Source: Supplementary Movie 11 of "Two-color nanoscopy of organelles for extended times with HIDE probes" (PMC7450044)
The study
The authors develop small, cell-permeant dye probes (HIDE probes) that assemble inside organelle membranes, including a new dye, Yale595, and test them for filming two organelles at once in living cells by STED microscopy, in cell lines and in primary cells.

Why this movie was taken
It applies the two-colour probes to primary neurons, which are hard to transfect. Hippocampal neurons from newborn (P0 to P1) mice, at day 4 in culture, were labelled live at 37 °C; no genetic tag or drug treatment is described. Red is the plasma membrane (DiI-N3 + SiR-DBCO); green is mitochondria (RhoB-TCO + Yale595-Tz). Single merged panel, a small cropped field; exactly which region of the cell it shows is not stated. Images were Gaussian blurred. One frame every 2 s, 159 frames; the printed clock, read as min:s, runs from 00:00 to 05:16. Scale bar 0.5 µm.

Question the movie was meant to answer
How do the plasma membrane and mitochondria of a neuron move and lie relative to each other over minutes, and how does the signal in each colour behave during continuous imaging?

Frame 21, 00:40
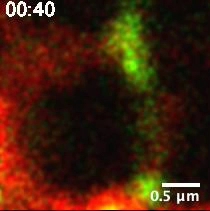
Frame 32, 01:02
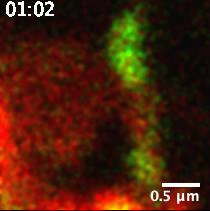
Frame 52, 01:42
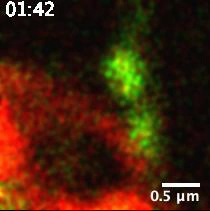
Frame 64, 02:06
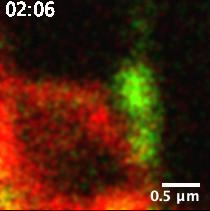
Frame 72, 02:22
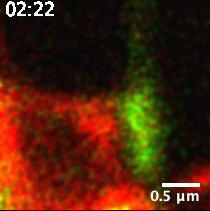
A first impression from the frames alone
Two mitochondria approach by turns, join end to end and do not part again. Seen: the shorter piece moves first, then the longer one closes in and turns into line. The ends abut or overlap by about 02:06, and the waist is much less distinct by 02:22. No parting is visible in the remaining ~3 min. Established: kiss-and-run contacts, stable fusion and simple abutment all occur in neurons. Inference: the alternating, slow approach looks more like intermittent pulling, a shared tether or process shortening than one motor run. A faint link across the gap from the start would make this re-joining of a constricted organelle rather than an encounter.

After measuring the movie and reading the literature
Two neuron mitochondria meet end to end
In the one nerve-cell movie available, two short mitochondria in one thin branch closed a gap, met end to end and showed no visible separation for about three minutes, but tests for true fusion either could not be run or came out unfavourable.

Two short mitochondria share one thin neurite, come together and do not visibly separate again. This is one pair in the only neuron movie. Whether they fused cannot be tested: there is no matrix marker, outer-membrane marker or depth. The indirect tests I could run went against fusion or were neutral.

What is seen is solid. The field does not drift and frames are not repeated. At first the longer, upper mitochondrion swings while the lower stays still. The lower climbs about 29 px in frames 26-35; both then close in, stall, and the upper drops onto the lower at about frames 62-66 while coming into line. 'By turns' is a fair first impression, but both move for much of the approach.

The finding dates the merger early. By 02:22 the deep gap is gone, but a dimmer lower part (0.74-0.77 of the upper) and a shallow waist (0.153, 0.127, 0.102) persist to about frame 102. In frames 116-157 waist and ratio (0.033, 0.98) match a single mitochondrion (0.053, 1.06). The residual waist overlaps the control range, so the brightness step is the stronger sign. The pair moves down and then up together, its lower end passing behind the scale bar and returning.

Against fusion: the object shortens from 104 to 67 px and green falls from 409 to about 280, near the upper piece alone. Bleaching is unlikely to be the main reason, since soma-corner green is flat. The step disappears because the lower part brightens; the upper does not dim, as plain mixing would require. Tilt, sliding overlap or compaction remain open. Widths show no lateral blur. About one contact in 14 fuses in cultured cortical neurons.

The suggested link across the gap is not supported: 37-46 grey levels against 34-40 elsewhere on the neurite. A shared pull is not established (r=0.57, p=0.11).

The paper pictures the pieces before and after in Fig. 4g but discusses filopodia. Supplementary Figs 16 and 18 show HeLa and HUVEC, not neurons. The nearest paper, PMC10175236, shows a moving mitochondrion fusing with a stationary one in hippocampal axons, with redox exchange. In HeLa Movie 9 a bead touches, leaves and re-contacts a tubule tip, so contact alone is not fusion.

Side result: the movie's scale bar disagrees with Fig. 4 and the stated pixel size by about 1.45-1.55-fold. What remains new is small: a step lasting 80-100 s after contact, once.

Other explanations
1. Depth change or sliding overlap (about 0.25): the pieces overlap in projection, or the object tilts so that part leaves the focal section. FOR: one plane; length and signal fall; both parts dim together in frames 61-78 and the lower later brightens alone; the upper had already shortened (major axis 103 px at frame 1 to 67 at frame 41). AGAINST: lower end followed continuously; no lateral broadening of the dim part (22-25 px); full overlap should add brightness, and the brightest pixels stay at 200-216.
2. Re-joining of one constricted organelle (about 0.05). Gap signal 37-46 is near the same neurite without a mitochondrion (34-40; background 15). Against me: at frames 16-24 the gap (46) is slightly above it, though red is also higher there (70.8 vs 31-34). Free swinging of the upper piece argues against a taut link, not a slack thin one.
3. Shared tether or process shortening as the driver: r=0.57, p=0.11; not established.
4. Drift, splice, bleaching: drift and splice rejected. Bleaching unlikely as the main cause of the loss: soma-corner green does not fall (63 at frame 60, 61 at 155), though that corner contains red bleed and moving cell.

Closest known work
Nearest: PMC10175236 (opened), cultured rat hippocampal axons: a moving mitochondrion fuses with a stationary one, redox equilibrates, then it divides. Same kind of encounter, with content proof that is lacking here.
PMC3368829 (opened): motor neuron neurites, fusion with mitoKaede mixing.
PMC4798454 (opened): about 1 in 14 contacts in cultured cortical neurons gives fusion.
PMC7382495 (opened): STED of mitochondrial fusion in HeLa, width at the fusion point growing from 0.3 to 0.8 um.
PMC3359327 (opened): fission and fusion sequences in HeLa and MEF.
PMC3981180 (opened): contiguous mitochondria couple electrically without matrix mixing.
PMC9907107 (opened): STED of hippocampal neuron mitochondria; damage develops rapidly.
Left as new: only one more encounter, with a brightness step lasting about 80-100 s after contact (n=1).

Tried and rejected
Gap signal as a mitochondrial bridge: about the level of bare neurite. Drift: flat. Lower piece leaving behind the scale bar: end followed down and back. Red bleed as the lower segment: red-only areas reach about 52 green at most, the segment about 130-170. Signal conservation as a fusion test: came out against fusion. Mixing as cause of equalisation: upper did not dim. Bleaching as main cause of the loss: soma-corner green flat from frame 60. Lateral defocus: widths stay 22-30 px, but axial change is not excluded. A first late-frame dip measure was spoiled by the profile tail and replaced.

